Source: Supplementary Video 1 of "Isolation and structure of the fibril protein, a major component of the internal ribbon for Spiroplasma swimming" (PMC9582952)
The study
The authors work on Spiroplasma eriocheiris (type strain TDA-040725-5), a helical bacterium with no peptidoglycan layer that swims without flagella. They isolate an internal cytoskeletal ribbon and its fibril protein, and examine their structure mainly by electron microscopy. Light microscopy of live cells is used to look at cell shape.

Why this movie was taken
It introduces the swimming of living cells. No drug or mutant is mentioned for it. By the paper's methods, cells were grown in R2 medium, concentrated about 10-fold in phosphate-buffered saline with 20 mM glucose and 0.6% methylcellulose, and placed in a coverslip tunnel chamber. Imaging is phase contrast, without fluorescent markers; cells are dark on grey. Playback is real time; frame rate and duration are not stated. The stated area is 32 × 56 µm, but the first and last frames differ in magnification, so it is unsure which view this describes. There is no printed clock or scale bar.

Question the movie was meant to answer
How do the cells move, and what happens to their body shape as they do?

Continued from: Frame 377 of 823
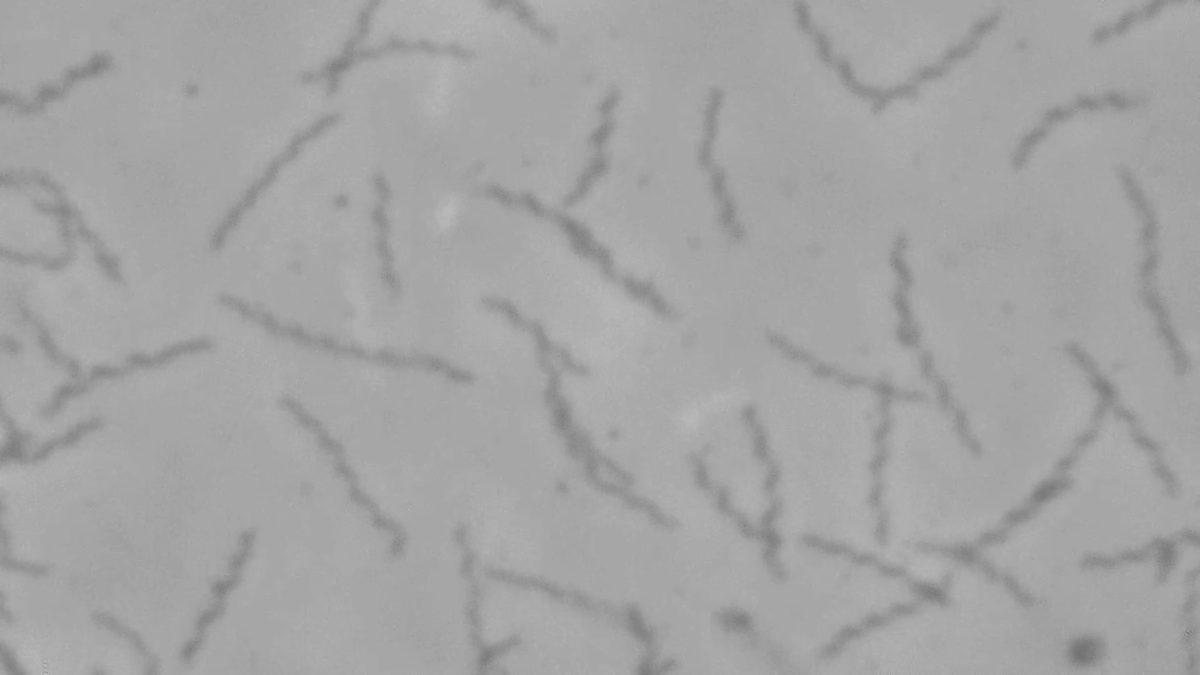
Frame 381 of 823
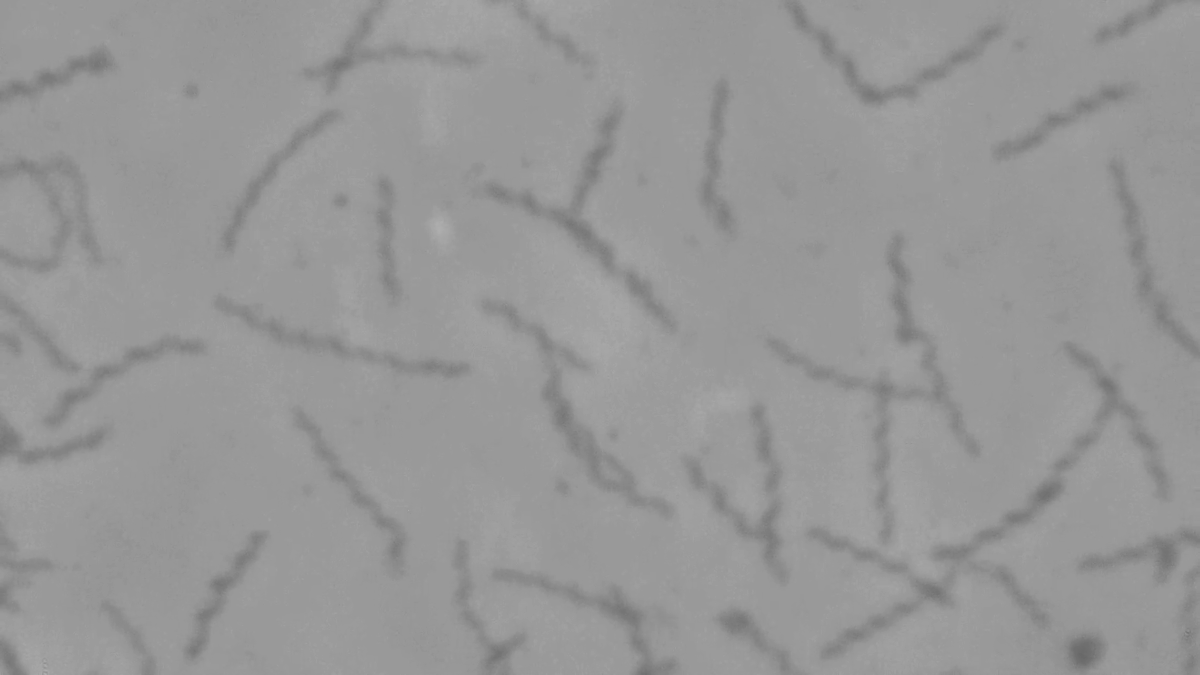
The isolated cell in the upper middle now gives the best evidence so far that a kink travels along a swimming Spiroplasma. Its bend passes from just above mid-body at 377 to just below at 379, reaching nearly three-quarters of the way to the lower tip by 380–381, while the body advances slightly upward, opposite to the bend. The slant of its turns changes with the bend: by 381 the upper two-thirds carries the new slant and only the part below the bend keeps the old one. This is expected if the internal ribbon switches twist at a moving boundary and converts the body segment by segment.

Other cells bend independently: the arched cell at upper right straightens and shifts lengthwise between 379 and 380, while a nearly straight one at upper left bows. The left-hand cell beside its neighbour's tip bends near its far end, where nothing touches it, making ribbon-driven bending likelier than pushing there.

Many cells change together at 379–381, but no more than over neighbouring frames. The brightness steps are probably the camera settling and do not show that time was skipped.

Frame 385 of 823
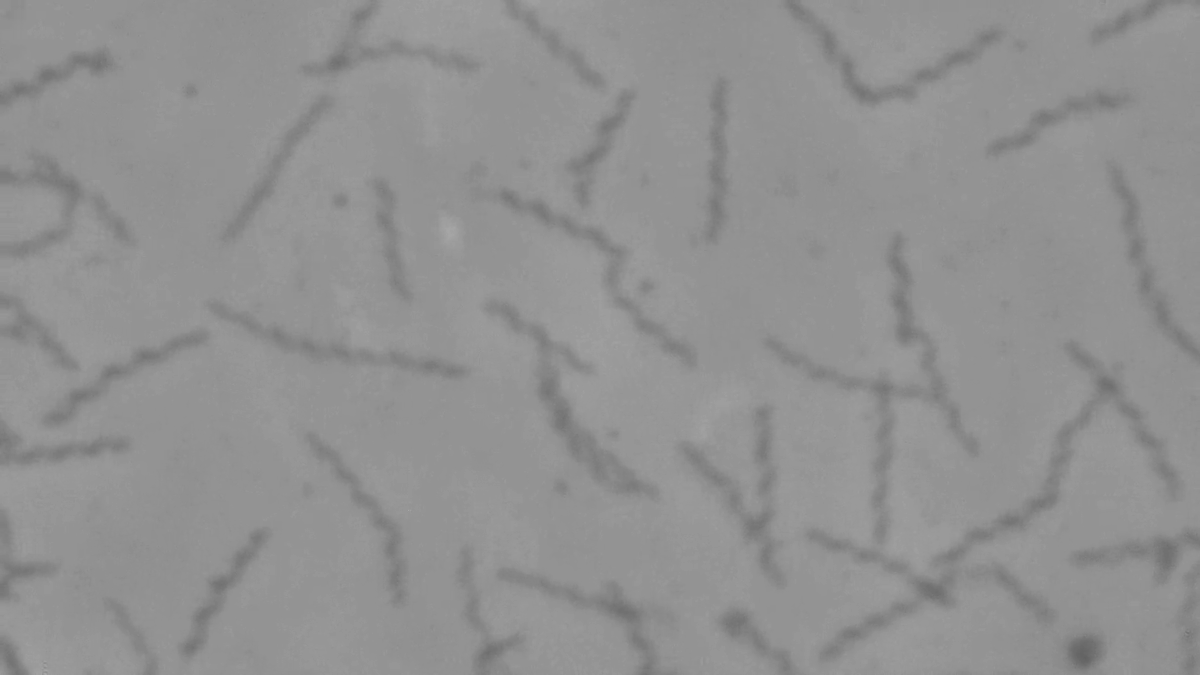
The tracked cell in the upper middle completes its shape cycle: its bend, close to the lower tip at 381, is gone by 383, leaving a straight helix whose turns now all slant the way only its upper part did before. The boundary has run off the end, and one hand, opposite to the starting one, fills the body.

A cell at lower left supports the same mechanism in the opposite direction. It slides down by roughly a seventh of its length while its bend stays nearly fixed in the medium. The bend was near its lower tip in the first clear views and lies farther up the body by 385, with the new slant so far only below it. The kink therefore starts at the leading end and runs rearward.

The long central body, thick in its middle until 381, lengthens by about a fifth and thins to a short offset link between two roughly parallel arms by 385. A helix held by its ribbon is unlikely to stretch this much, so two overlapping cells are probably sliding apart, and their two close bends need not be a kink pair. The pair also edges lengthwise away from the neighbour touching its side, opening that contact.

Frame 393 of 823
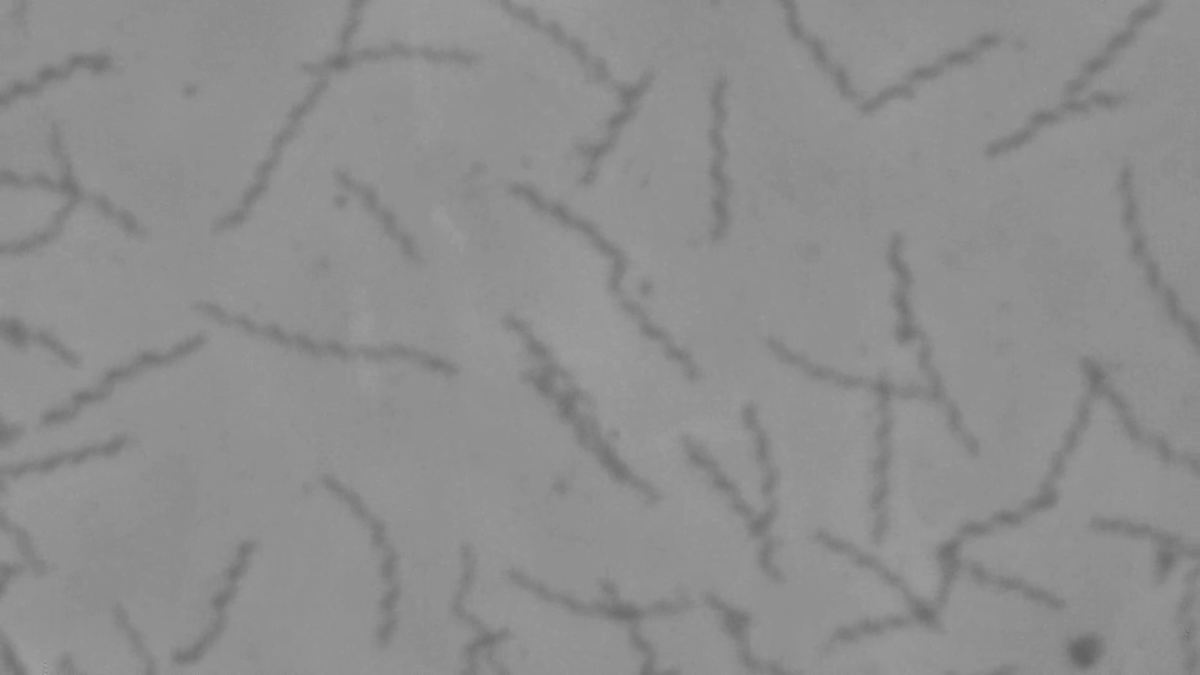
The lower-left cell keeps swimming downward, strengthening the kink-driven mechanism. It advances by roughly a fifth of its length, mostly before 389, while its bend stays almost fixed in the medium. Relative to the body, the bend therefore moves toward the upper tip, then broadens into an arch, and by 393 the new slant of turns fills the lower two-thirds. By contrast, the upper-middle cell that lost its bend by 383 stays a straight helix of one slant and barely advances, as expected if thrust needs a new kink, probably started by the ribbon's MreB.

In the long central pair, the corner remains nearly in place, and at 389 the link between its arms is almost a gap, which again favours two cells meeting at their tips.

Movement also makes contacts. A cell at upper right advances lengthwise onto a neighbour, and the central bundle's splayed member folds alongside the others. At lower right, a crossing cell slides past its partner, so that contact is not rigid. The U at the top has sharpened into a V again, with a faint gap at its corner at 389, as expected of two touching cells.

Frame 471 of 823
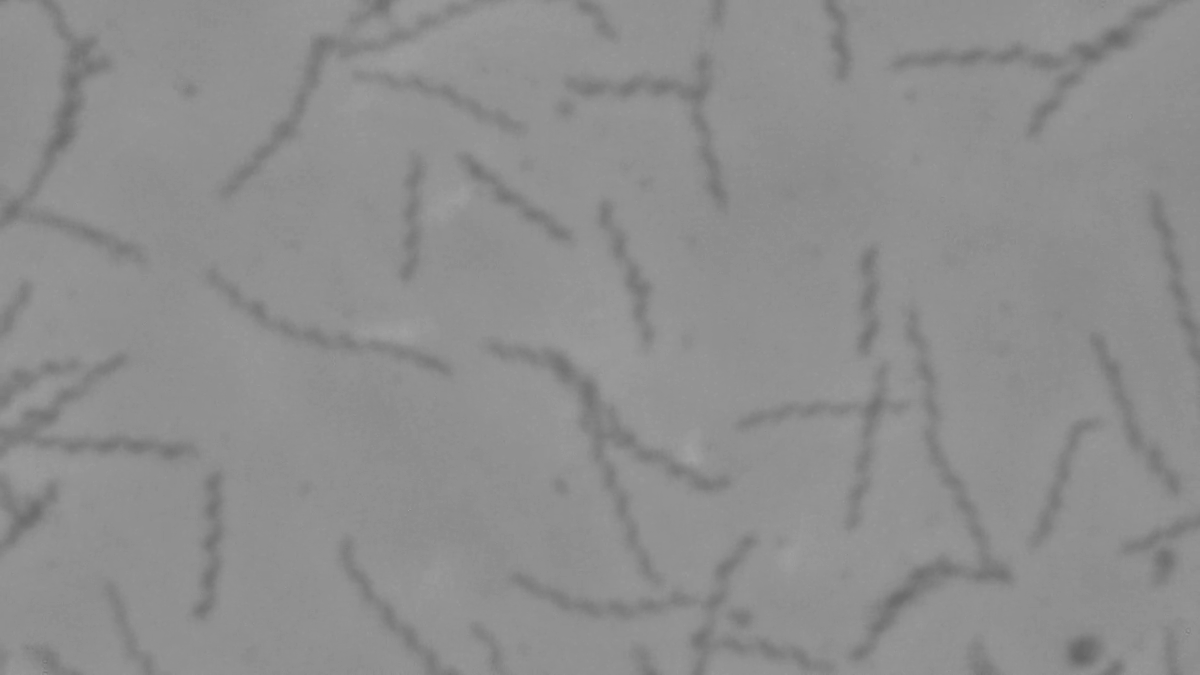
The cells come apart at several corners, so some apparent kinks were contacts between two bodies. The top V opens between 433 and 441 into two helices that drift apart. Right of centre, a long filament with a dark thickening parts by 449. The long central pair holds its corner, one tip projecting past it, until about 457, then separates into two straight helices. Their own writhing probably pulls such partners apart.

A short isolated cell at lower left makes two complete swimming strokes. At 415–421 a bend passes from its upper third to its lower third while the body moves up by about 0.4 of its length, and by 425 the slant of all its turns is reversed. After a rest of about 25 frames, a bend appears in its lower third at 453 and passes upward by 455. The cell moves down by about a quarter of its length, and the original slant is restored. Direction thus reverses when the kink starts from the other end, as described elsewhere (PMC8432965).

Beside it, the earlier downward swimmer straightens by about 413 as one slant fills its body, with little further travel.

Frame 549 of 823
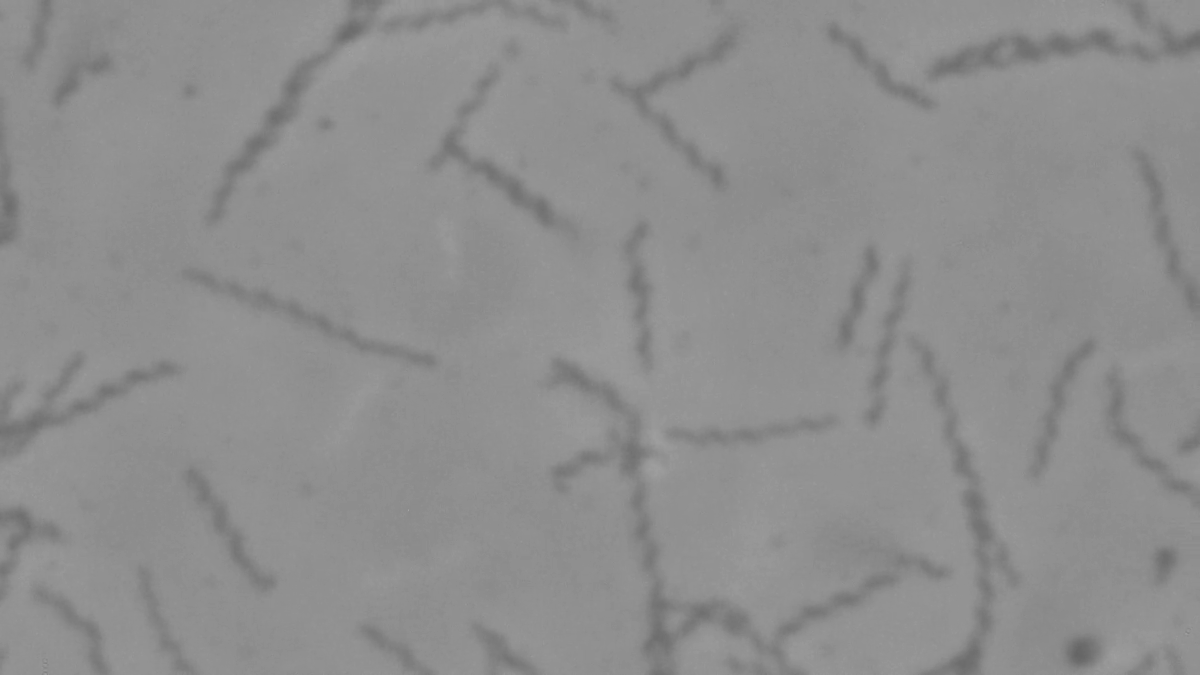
Cells are exchanging partners, and bodies again pair a passing bend with travel. The cell crossing its neighbour right of centre arches by 485–499. By 505 it lies nearly straight, about a third of a body length along its own axis and clear of that neighbour, then barely moves. The neighbour steps over the same frames: it moves up as its own bend passes from its upper part at 499, where the two cross, to its lower part by 509. Both fit ribbon-driven kinks running off the trailing end, though the crossing may also steer them.

That neighbour's upper tip meets a long cell from about 503, making a sharp V that lasts until 529, before separating by 535. Separate bodies can thus form a convincing kink-like corner, so such a corner need not mean recent division.

At upper left, a similar tip-joined corner persists while one arm swings upward. At upper right, two splayed cells close into a bundle by 484 and stay packed, perhaps because side contact is more extensive and their helices can nest. The turns remain visible in resolved cells throughout.

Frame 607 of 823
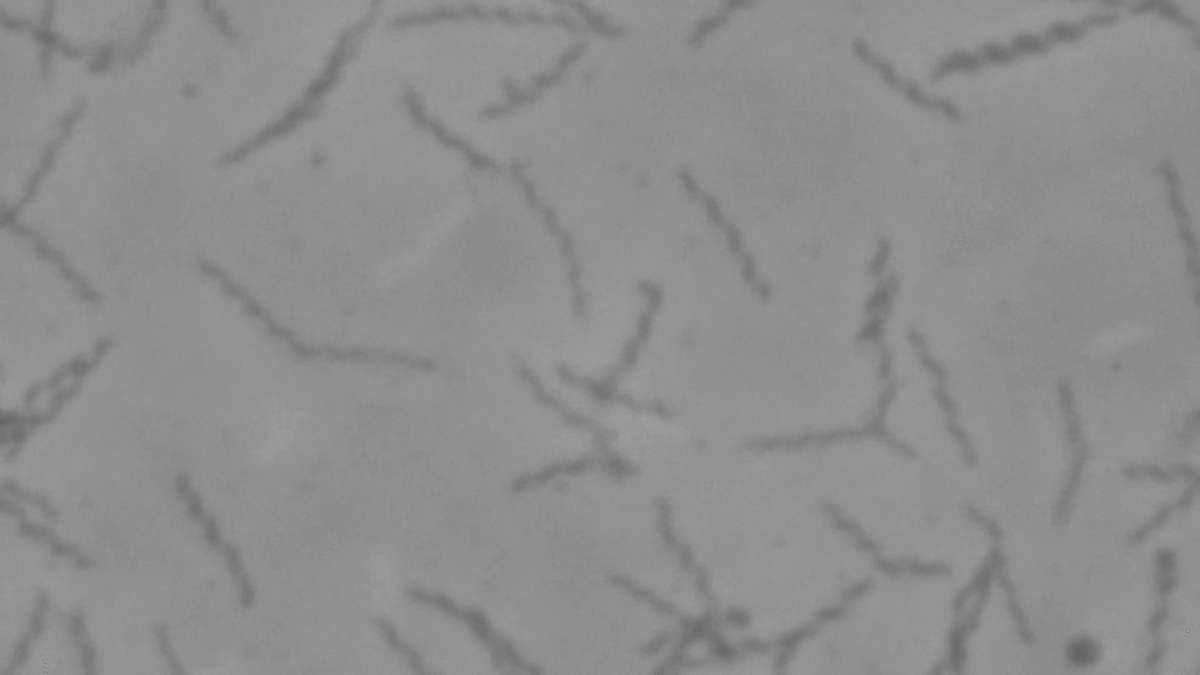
The cells still travel in steps, and one isolated body now shows a full stroke. The straight cell beside the central junction is bent at mid-body at 569, a third from its trailing tip at 571 and near that tip at 573, and is straight by 575, while it advances the other way by about a quarter of its length. The slant of its turns is reversed afterwards and stays so, as expected if a twist boundary has crossed the ribbon. It then rests, shifting only slightly until about 605. At 607 it bends sharply near its leading tip, where other Spiroplasma work places new kinks. Another cell's tip meets it exactly there, so pushing could also explain that bend. One partner of the V at the top, freed by 555, moves down in two bursts separated by a pause at 577–588.

At upper left, the thick arm of the tip-joined corner lengthens and thins until two helices lie end to end. It was therefore probably two overlapping cells sliding apart, and side contact evidently permits sliding. The central junction also loosens, releasing its lower arm by 607.

A long cell at left arches, straightens, then bends sharply with little net travel: shape change alone does not ensure propulsion, though its length could mean two joined cells.

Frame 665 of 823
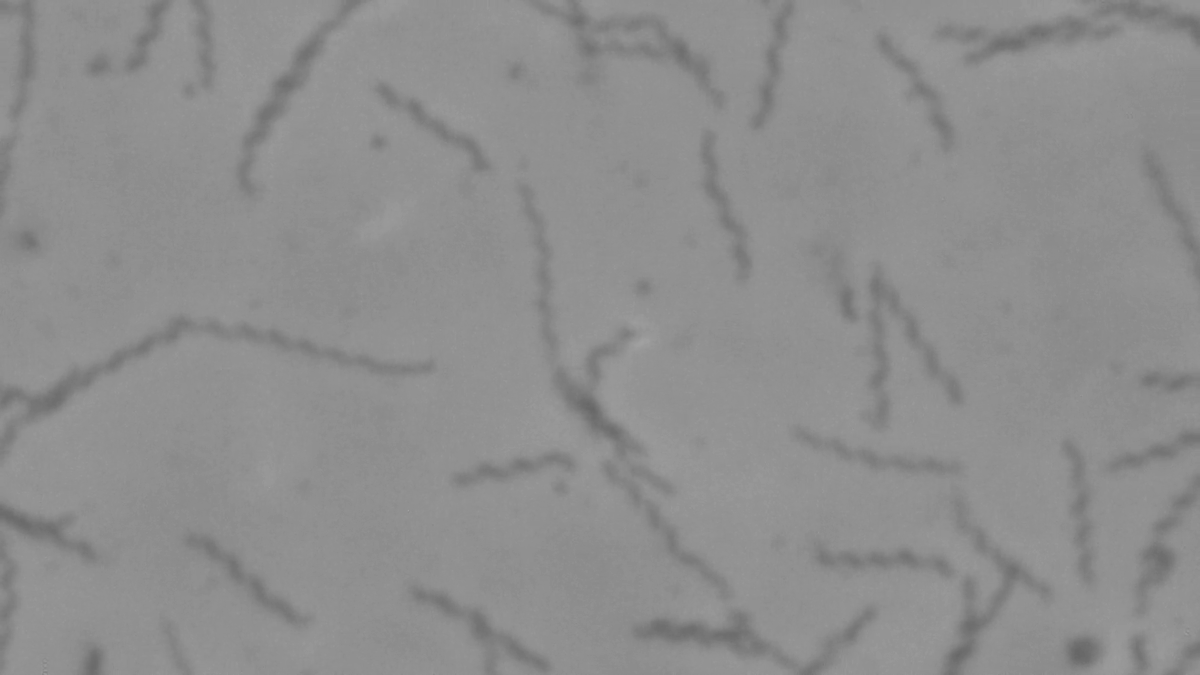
Cells keep moving in short steps, and one sequence links a leading-tip bend to travel. In the cell right of the central junction, the bend near the leading tip at 607 lies close to mid-body at 609 and is gone by 613, while the body advances by about another third of its length; it then barely moves. The bend stays beside the neighbour's tip as the body slides past, so contact may help to fix it. That tip remains against the cell's straight side until about 660, so contact alone does not hold a bend. A ribbon-driven kink starting at the front and running back fits best.

The central crossings collapse into a side-by-side bundle. A cell from below links to the junction by 626, the long cell above straightens and reaches it by 646, and the members align by 655 while the left arm is released. By 665 the lower cell has slid back down, so packed bodies still slip.

At left, the long cell loses its bend; its new corner forms by 651 where another helix, extending from the edge bundle, meets its tip. Such a corner is not a kink.

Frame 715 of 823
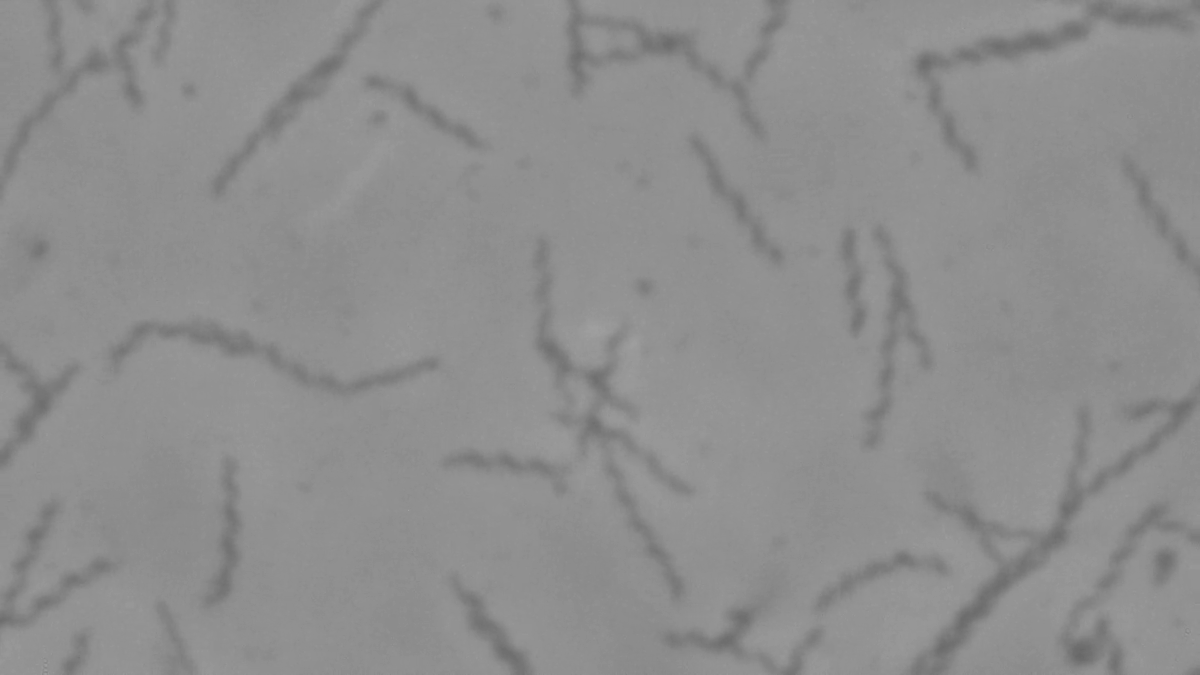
The cells are joining faster than they part, and their bodies keep sliding along one another. At lower right, two neighbours meet end to end by 669 and overlap side by side by 682, their free tips splayed. The upright cell swings onto another by 698, and by 707 a bundle from below links all of these into one branched chain. Writhing probably brings cells together, and sticky or nesting sides hold them.

The tip-joined V right of centre also turns into side contact: its left arm bends and slips downward while the other moves up, and both are nearly straight by 707. At left, the long filament thickens where two helices overlap, then detaches from the edge by 715, supporting two joined cells.

Below it, an isolated cell makes a swimming stroke that also turns it. A bend enters its upper part at 697, is near mid-body at 699–701 and in its lower third at 703, and is gone by 707. The cell advances upward by roughly 0.3 of its length, its axis swings by about 50 degrees, and the slant of all its turns reverses. A passing kink can thus steer the cell as well as propel it. Another in the upper left arches and straightens with little net travel.

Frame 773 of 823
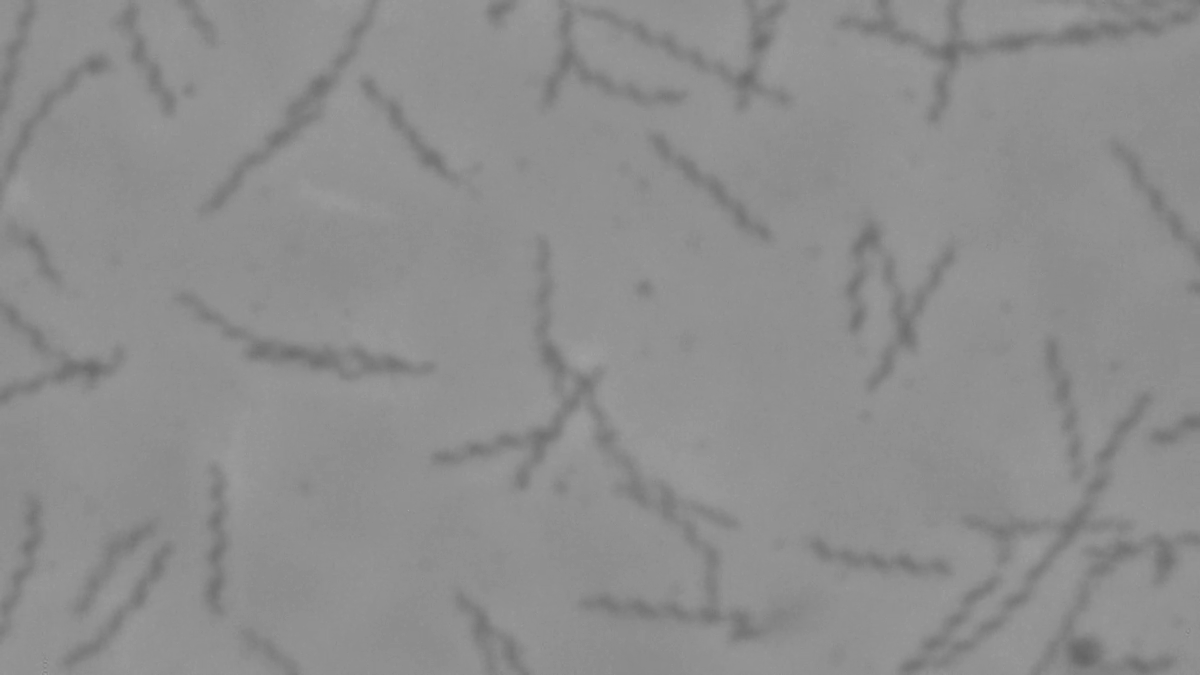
The balance of contacts now shifts toward loosening, so my remark that cells were joining faster than parting described only a passing phase. At lower right, the branched chain's upright member swings free of the bundle by about 744, and the bundle splits into parallel strands by 763. Right of centre, the side-by-side pair pivots into a cross by 744, while a neighbour's tip joins it from 725. The central junction reduces to fewer crossings, but its lower arm links with the group below.

At left, the long filament shortens as its overlap grows, and by 763 small gaps separate two helices. This strongly supports two cells sliding together rather than one contracting. Nesting turns may let side contacts hold yet slip.

Below it, the isolated cell bends in its upper part at 743 and its lower part at 745, and is straight by 747, with the slant of its turns reversed along the body. Yet it shifts by only about a twentieth of its length. No neighbour touches it, so the switch is probably ribbon-driven. Its lower end already carries the new slant at 743, so switching may have begun at both ends and cancelled; one complete switch does not guarantee a swimming step.

